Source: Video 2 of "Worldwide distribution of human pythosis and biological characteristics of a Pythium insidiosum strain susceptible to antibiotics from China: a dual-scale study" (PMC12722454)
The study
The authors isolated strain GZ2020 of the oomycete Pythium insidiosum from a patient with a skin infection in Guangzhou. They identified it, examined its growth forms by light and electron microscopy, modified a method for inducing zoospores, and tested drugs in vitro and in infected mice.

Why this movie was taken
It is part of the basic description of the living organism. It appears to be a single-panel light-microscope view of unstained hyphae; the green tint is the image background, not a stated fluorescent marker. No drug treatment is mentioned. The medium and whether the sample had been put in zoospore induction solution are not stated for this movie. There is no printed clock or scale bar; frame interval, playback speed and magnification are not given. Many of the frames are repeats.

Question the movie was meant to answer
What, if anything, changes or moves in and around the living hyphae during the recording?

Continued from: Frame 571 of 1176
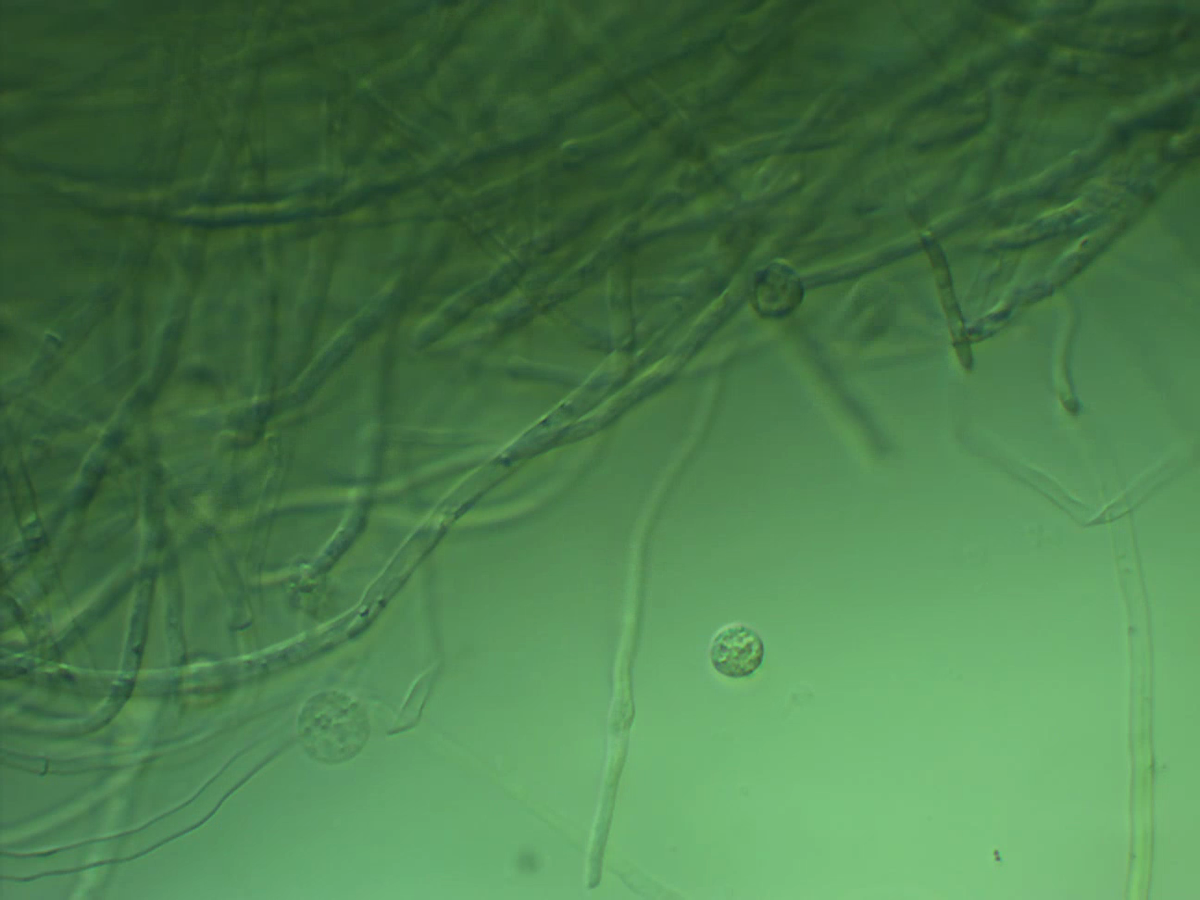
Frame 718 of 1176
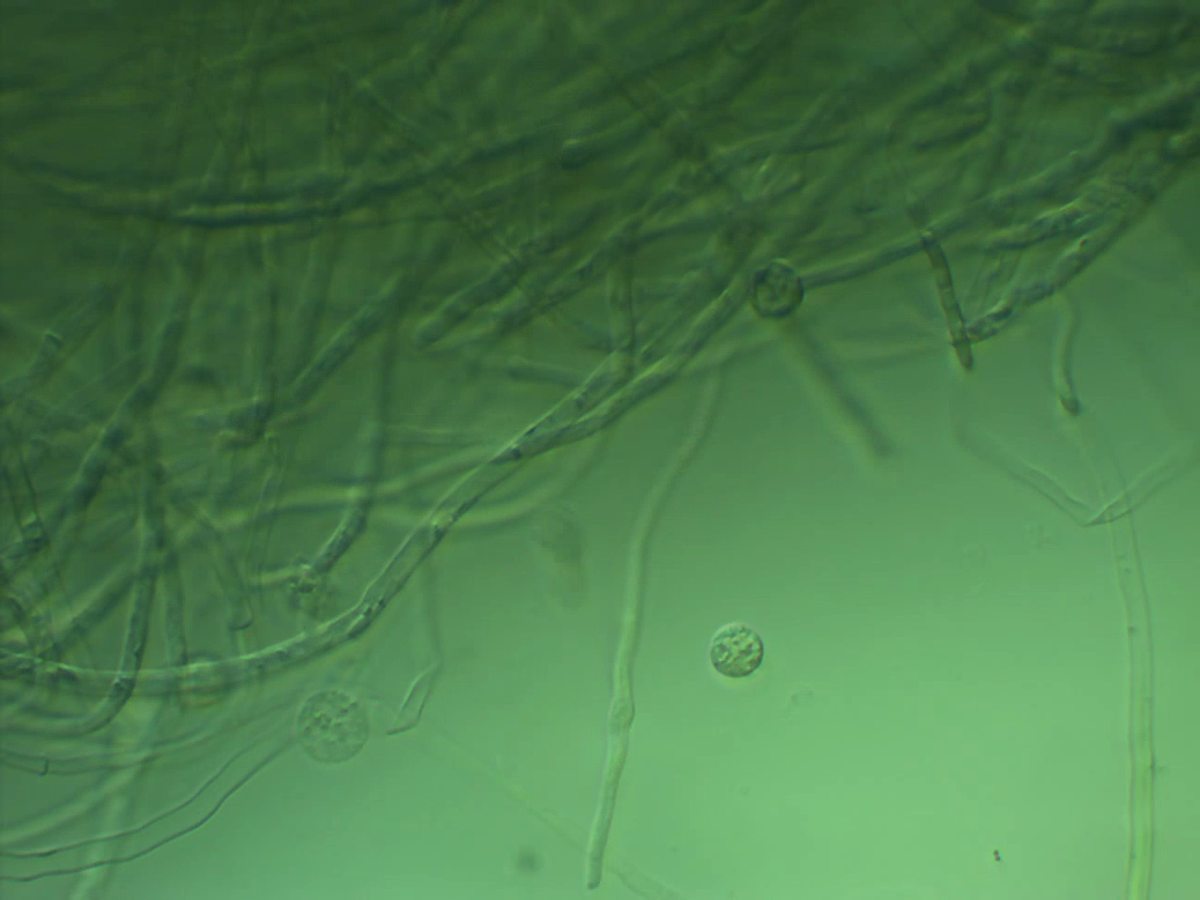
A motile cell pauses against a hypha and leaves as a second swimmer arrives. Early in this stretch a bright-centred round body settles over the upper part of the long hanging hypha and keeps that place for most of the interval. Its outline and bright centre keep shifting, so the pause is real and the cell is probably alive and moving in place. Then another cell sweeps in from the far side as a curved streak more than four cell widths long, blurred bodies lie on both sides of the hanging hypha, and both are gone. One trace runs behind the main hypha while a round body appears lower in the fluid, so the two probably parted; which cell took which route is unclear, and no contact between them can be shown. The departure argues against firm encystment.

Inside the mat, another body wavers over a short distance, and the one deeper in stays near its earlier place.

Inside the main hypha, the lower dark granule has moved about half a hypha's width farther up the tube, and its upper neighbour has slipped by a similar distance toward it. The hyphal tips have not extended, the free cell has no germ tube, and the pale body shows no release.

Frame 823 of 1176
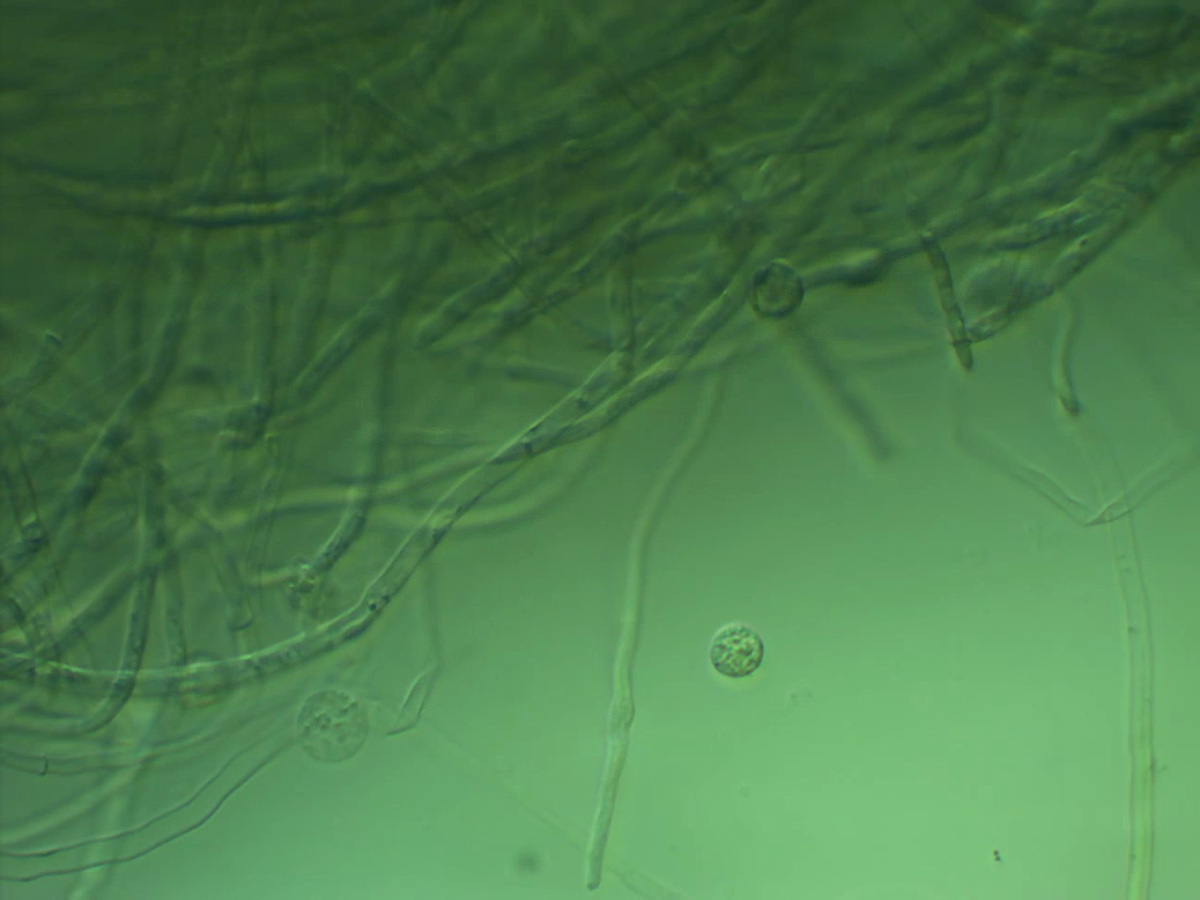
One cell circles in the fluid between the main hypha and the long hanging hypha, then darts along the mat's edge. Its positions follow one another closely enough to join: it hovers, dashes down beside the hanging hypha, turns back, shows as a pale ring near the main hypha's bend, and then runs up to the top of the hanging hypha. Meanwhile a second cell moves just inside the mat, and the two come close near the main hypha before separating. Loops broken by short stops suit a zoospore; related zoospores are known to slow sharply at each turn before running again (PMC9068220).

Streaks then run along the mat's edge past the ring-like body, and two dark bodies appear around the short dark hypha. By the current frame one lies in the loop of hyphae beyond it, and the other is probably the spindle-shaped bulge now drawn out along the hypha next to the ring-like body. The hypha there was smooth just before, so the bulge is a newly arrived cell far more likely than a hyphal swelling.

The lower dark granule in the main hypha moves about half a hypha's width, faster toward the end. The free cell has not germinated, the pale body below the mat releases nothing, and the hyphal tips do not measurably extend.

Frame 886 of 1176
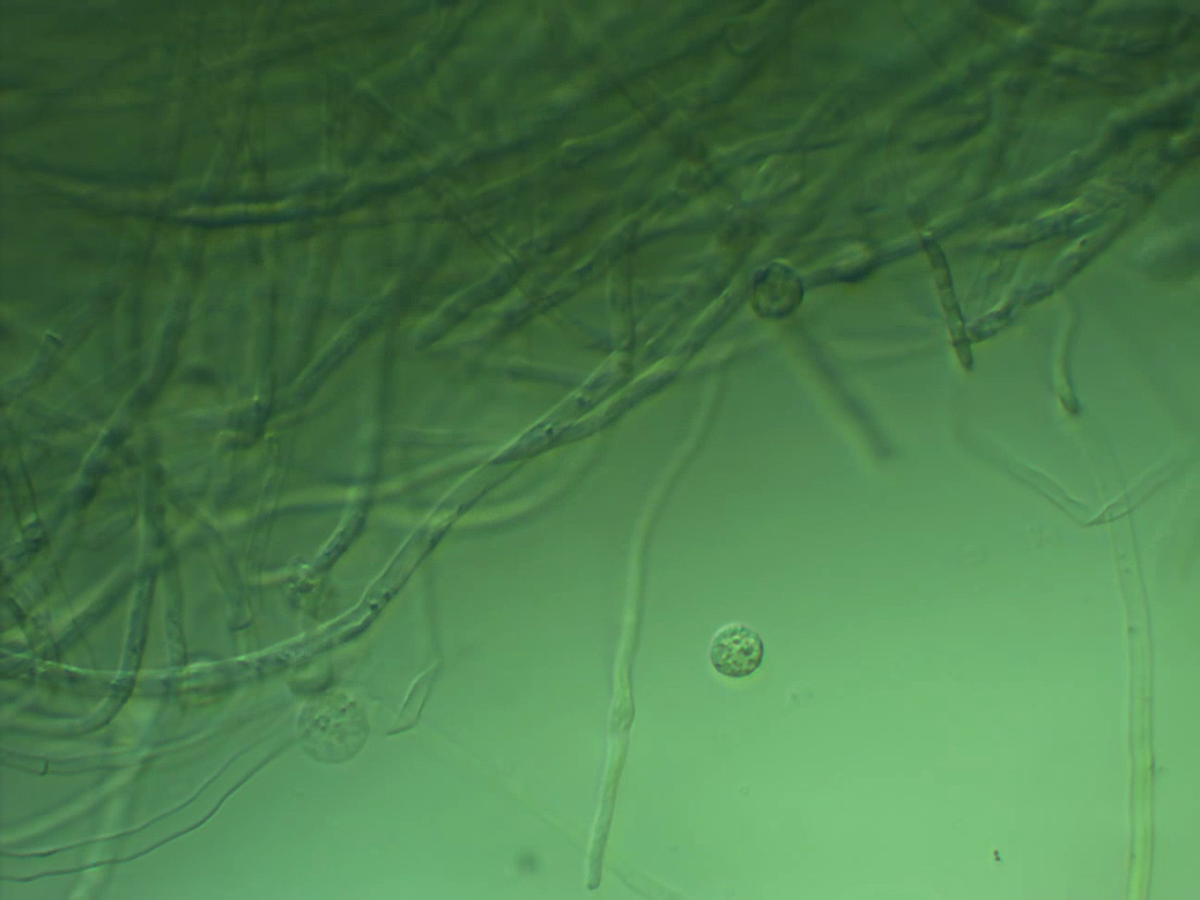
The cell in the loop of hyphae swims off along the mat while the one beside the ring-like body stays, so two neighbours that arrived together behave differently. The leaving cell can be followed as a trace beneath the short dark hypha, a ring with a tail near the top of the hanging hypha, and then a series of runs and turns down and back up the fluid. By the current frame a blurred body lies beneath the main hypha's bend, overlying the pale granular body. It is probably the same cell, and because it arrives from outside it is not evidence of release. Another swimmer shows beyond the short hyphal tip and along the far edge.

The bulge keeps its place on the hypha, shortening a little and changing contrast. A zoospore lodged against the hypha fits; encystment is not shown.

In the main hypha, the same dark granule advances by about a hypha's width, several times faster than earlier in the movie, and draws level with its former upper neighbour. A granule farther on holds still, and others nearer the bend slip backward. This favours selective transport, probably along the cytoskeleton, over bulk flow. The free cell has not germinated, and the tips have not measurably extended.

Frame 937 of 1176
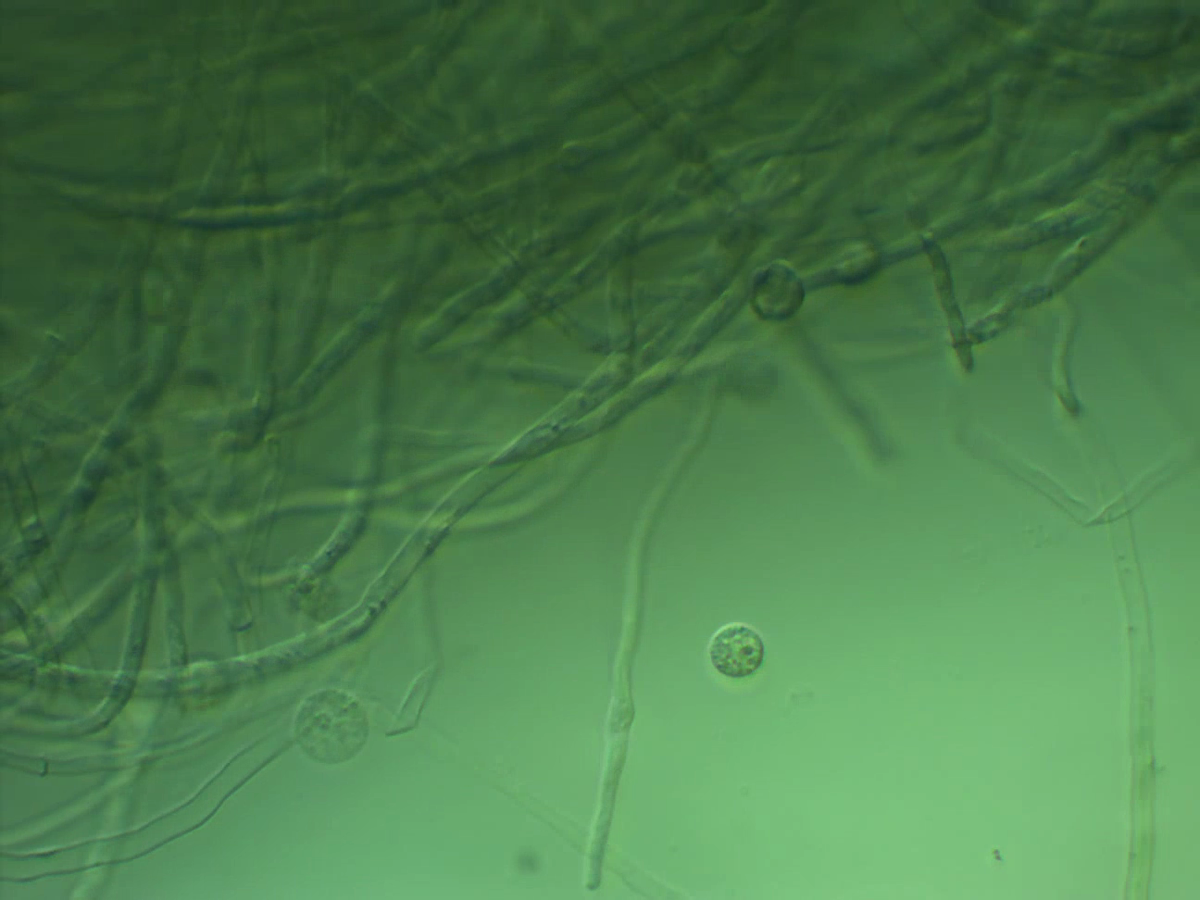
Motile cells are now swimming fast, curved paths around the colony, with at least two active in the fluid together. The visitor beneath the main hypha's bend leaves early, so it did not settle, and the pale granular body it overlay remains intact, with no release visible. A second cell hovers at the far edge beyond the right-hand hypha for a few views before fading, and another hovers among the hyphae inside the mat. Meanwhile, arcing streaks and blurred bodies appear in the open fluid, near the bent filament and finally by the top of the long hanging hypha. The streaks suggest a cell crossing several body lengths during one exposure. Such alternation of rapid turns and pauses suits zoospores, although flagella remain unresolved and most identities cannot be linked.

The cell forming the bulge beyond the ring-like body stays in place and looks rounder, as a lodged cell drawing in its outline would. In the main hypha, the travelling granule goes on by about a third of a hypha's width, then stops and loses contrast, perhaps by changing depth. The free cell's granules rearrange without germination, and hyphal tips show no measurable extension.

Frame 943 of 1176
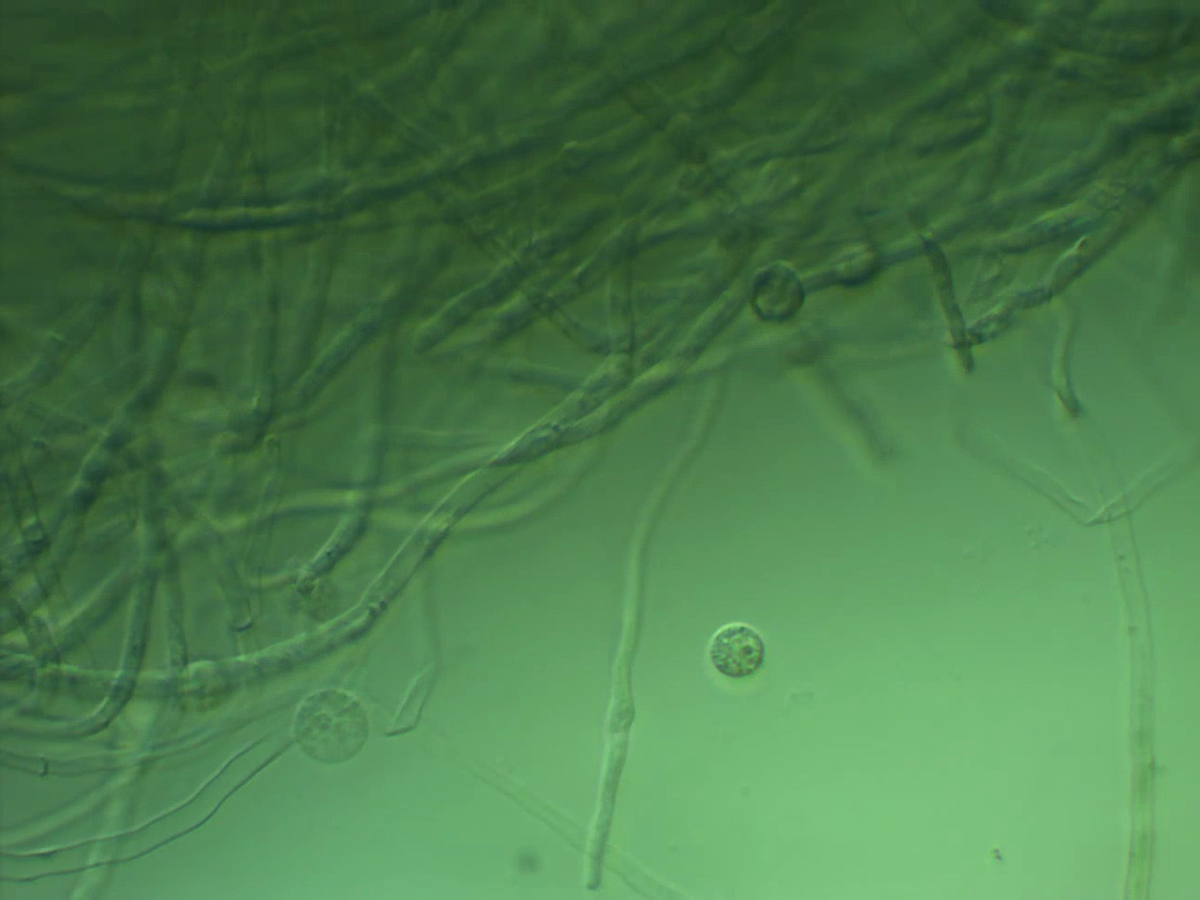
At least one motile cell is still moving along the mat. The blurred body by the top of the long hanging hypha holds its place through most of this short stretch. It then lies about one body length away, beneath the ring-like body, where it overlies the base of the out-of-focus short hypha. The hold is only a repeated view, so it is not evidence of a pause. The hyphae around it stay fixed, so self-propulsion still fits, and a zoospore skirting the mat remains the best guess; contact with the hypha cannot be judged out of focus.

A second cell is probably moving nearby: a dim body in the angle beyond the short dark hypha gives way to a faint smear beneath the bulge, and a smudge lies at the far edge. The focal plane also shifts slightly in this step, blurring the right-hand hypha and the granules in the pale body, so a pale outline now seen in that angle is probably part of a hypha and not an arrival.

The bulge beyond the ring-like body stays put, the free cell has not germinated, and the pale granular body releases nothing.

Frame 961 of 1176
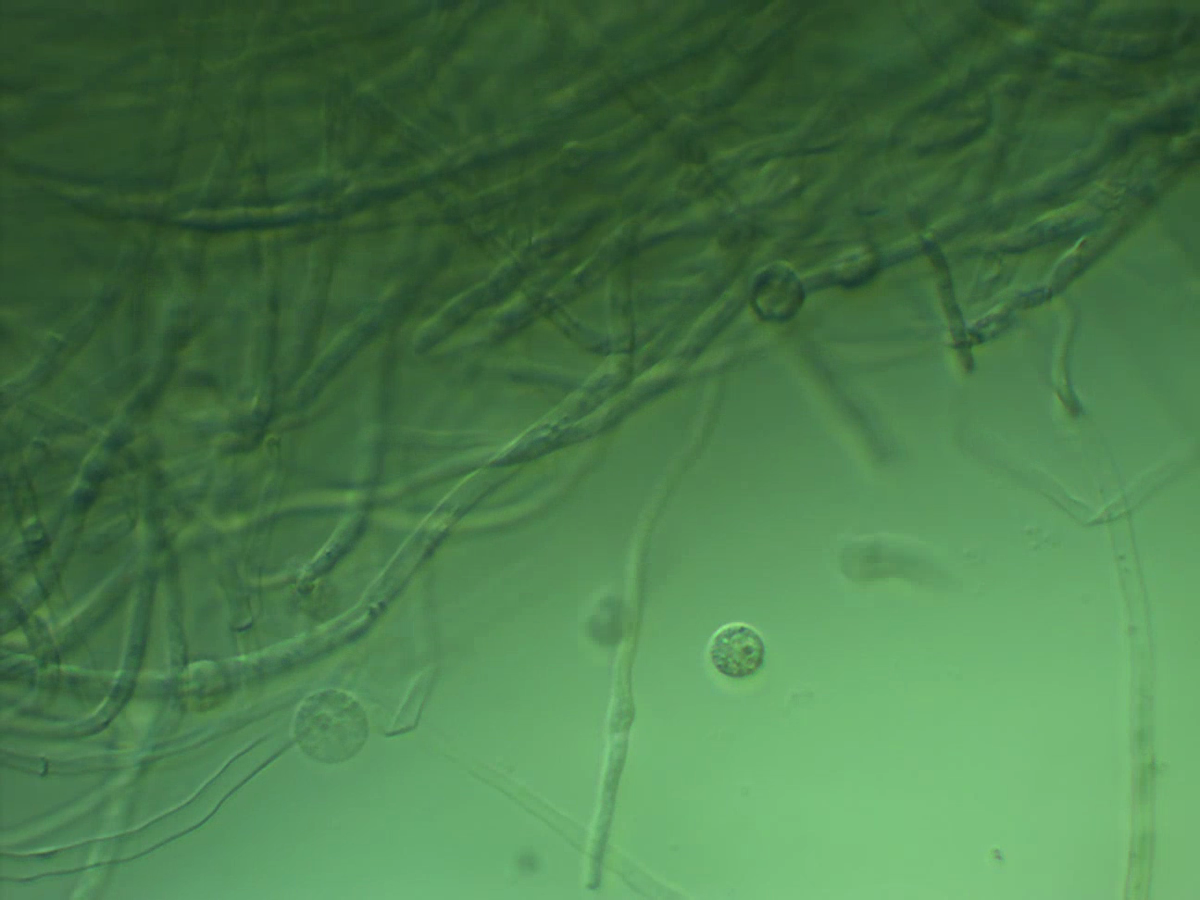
At least two and probably three cells are swimming at once in the fluid below the mat, on separate paths. The visitor beneath the ring-like body leaves the base of the short out-of-focus hypha, so it did not attach there. Curved streaks then cross the region by the top of the long hanging hypha, and a round body ends up farther down the same hypha, probably the same cell skirting it. A faint trace on the side toward the main hypha is probably a third swimmer.

Meanwhile another cell enters from the side of the bent filament as a streak about three cell widths long. By the current frame its trace is shorter and bent, and it has barely advanced, so it probably slowed or turned. Fast runs broken by turns suit flagellar swimming, and different directions among fixed hyphae argue strongly against drift; zoospores remain likeliest, with flagella unresolved.

The pale outline in the angle by the short dark hypha is still there, as expected of part of a hypha. The free cell and hyphal tips are unchanged.

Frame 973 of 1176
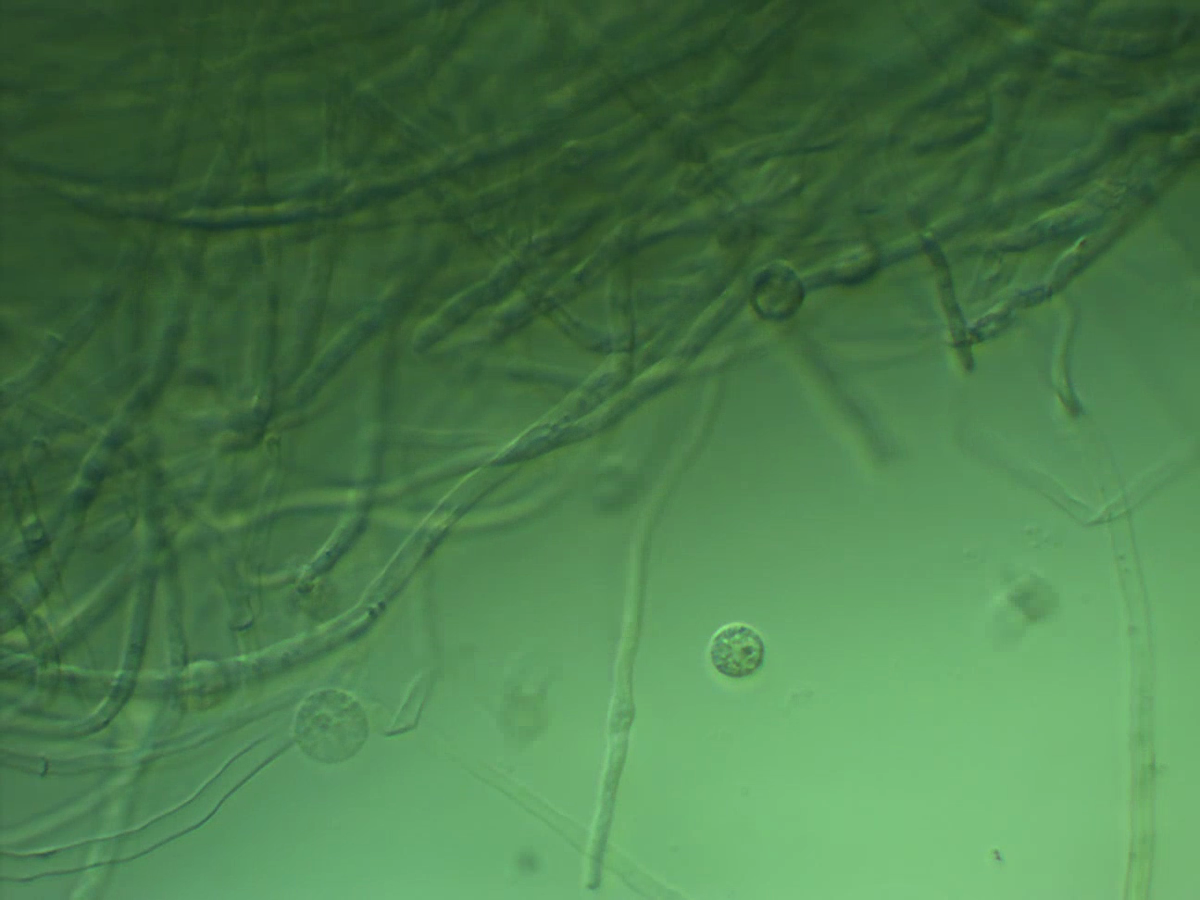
Three cells are probably swimming around the mat at once, and one of them has clearly changed course. The cell in open fluid, last seen heading toward the free round cell, next appears farther back toward the bent filament as a round body trailing a streak about two cell widths long. It then lies a short way nearer that filament, with an irregular, two-lobed trace. This supports the turn suspected at frame 961. Known zoospores reorient by changing how their two flagella beat, but no flagella are resolved here. The apparent pause after the streak is probably repeated video frames.

A second body leaves the middle of the long hanging hypha, and one lies near its top by the current frame, perhaps the same cell skirting it. Meanwhile a smear near the main hypha's bend gives way to a dim body between the pale granular body and the hanging hypha, probably a third swimmer. The pale body keeps its outline and granules, so nothing suggests it released this cell. The free cell shows no germ tube, and the hyphae show no growth.

